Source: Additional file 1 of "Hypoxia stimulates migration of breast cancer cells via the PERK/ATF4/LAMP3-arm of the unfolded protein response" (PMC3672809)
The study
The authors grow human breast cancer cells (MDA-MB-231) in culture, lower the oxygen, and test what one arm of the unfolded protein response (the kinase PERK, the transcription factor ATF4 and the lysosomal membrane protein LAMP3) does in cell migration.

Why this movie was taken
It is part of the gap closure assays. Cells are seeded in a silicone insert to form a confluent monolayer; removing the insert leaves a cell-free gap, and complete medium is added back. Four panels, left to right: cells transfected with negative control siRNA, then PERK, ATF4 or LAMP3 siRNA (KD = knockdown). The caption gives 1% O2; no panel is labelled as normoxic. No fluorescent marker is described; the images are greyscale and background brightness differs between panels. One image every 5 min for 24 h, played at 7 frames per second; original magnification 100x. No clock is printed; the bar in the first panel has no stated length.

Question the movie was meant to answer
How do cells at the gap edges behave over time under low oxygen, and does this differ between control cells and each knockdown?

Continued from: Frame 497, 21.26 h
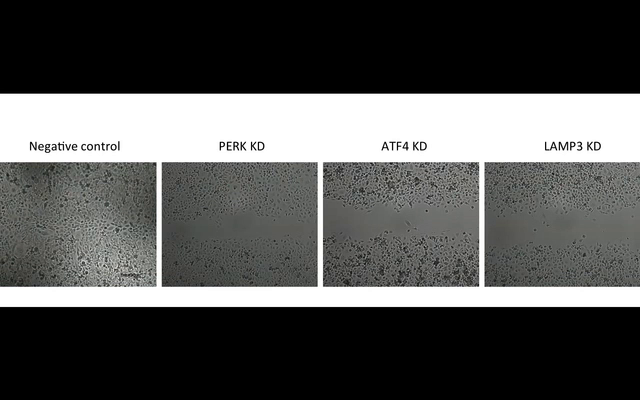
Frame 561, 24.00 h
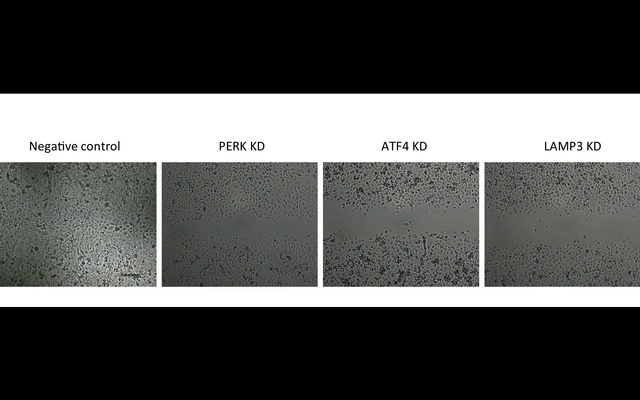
The control cells end as a continuous layer, but nothing can be read from their stillness: the panel shows one held image from about 21.9 h, while the knockdown panels keep updating.

The knockdown cells still face open gaps after 24 h, yet all three populations advance in this interval. The PERK and ATF4 gaps each lose roughly a tenth of their remaining width and the LAMP3 gap a little less, much the same slow pace as before. In ATF4 knockdown, a few dark cells line up just behind one front. In its gap, the spindle-shaped cell and its smaller neighbour draw together, but no group crosses. In LAMP3 knockdown, an isolated cell changes shape, while a round one stays put.

Over the whole movie, depleting any of the three proteins coincides with slow advance rather than complete arrest. This fits PERK, ATF4 and LAMP3 acting in one pathway that supports motility, but similar outcomes do not prove their order. Poorer health or growth remains possible, and without normoxia the movie cannot show that the effect is specific to hypoxia.

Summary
MDA-MB-231 cells usually have weak cell–cell adhesion and crawl as loosely coupled individuals; actin-driven protrusion and integrin adhesion probably drive this, though molecules are not visible here. From other work, hypoxia can activate PERK, favouring ATF4 and then LAMP3. At 0 h all four populations face empty strips with nearly straight edges. Control cells advance visibly by 2.83 h, mostly after about 1.5 h. Their ragged fronts cover more than half the gap by 9.51 h, leave a narrow lane at 13.46 h, bridge it around 14.3 h and leave no continuous lane by about 16.8 h. Many edge cells advance together, while one breakaway cell gains little after its first run. The closed layer then rearranges only locally, and its panel is a held image from about 21.9 h.

Knockdown fronts creep at a nearly constant pace to the end. The control closes about 6–7% of its starting gap per hour; PERK, ATF4 and LAMP3 knockdown close about 2.3, 1.7 and 1.5%. By 24 h they have covered roughly a half, two fifths and a third of their gaps. A few ATF4 and LAMP3 knockdown cells nevertheless break away and crawl far into the gap.

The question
The movie answers partly. The difference in edge behaviour is clear: control fronts become ragged, invade and meet, whereas all three knockdown gaps narrow but stay open. The 0, 9.51, 13.46, 18.77 and 24.00 h frames show this. PERK knockdown is the fairest comparison, because its starting gap resembles the control's; ATF4 and LAMP3 knockdown gaps start wider. The knockdowns cannot be ranked confidently from one field each.

The movie does not separate weaker motility from poorer growth, adhesion or health, confirm knockdown, or prove the order PERK–ATF4–LAMP3. Without normoxia, it cannot show that hypoxia causes or is needed for the effect.

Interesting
1. Single knockdown cells can crawl about as fast as the control breakaway cell: one in ATF4 knockdown (6.8–10.5 h) and one in LAMP3 knockdown (4.2–6.3 h) each move some 15–20% of their gap width per hour. The fronts may lag because fewer cells leave or persist, not because crawling fails. Moderately sure of the speeds, unsure of the cause, since these cells may have escaped knockdown; tracking many cells with a labelled siRNA would test it.

2. The crescent-shaped ATF4 knockdown cell crosses to the opposite front, loses its leading edge at about 11.6–12.6 h and crawls back with the crescent bowed the other way. This resembles contact inhibition of locomotion. Moderately sure it is a cell; higher-magnification imaging with an actin label would show whether contact triggers the turn.

3. The closed control seam is about as densely populated as its flanks (17.83–18.77 h), apart from a few broad, pale cells. Inflow may suffice or division may help. Low confidence, because crowded flank cells are hard to count; nuclear tracking with EdU labelling, or a division block, would test it.

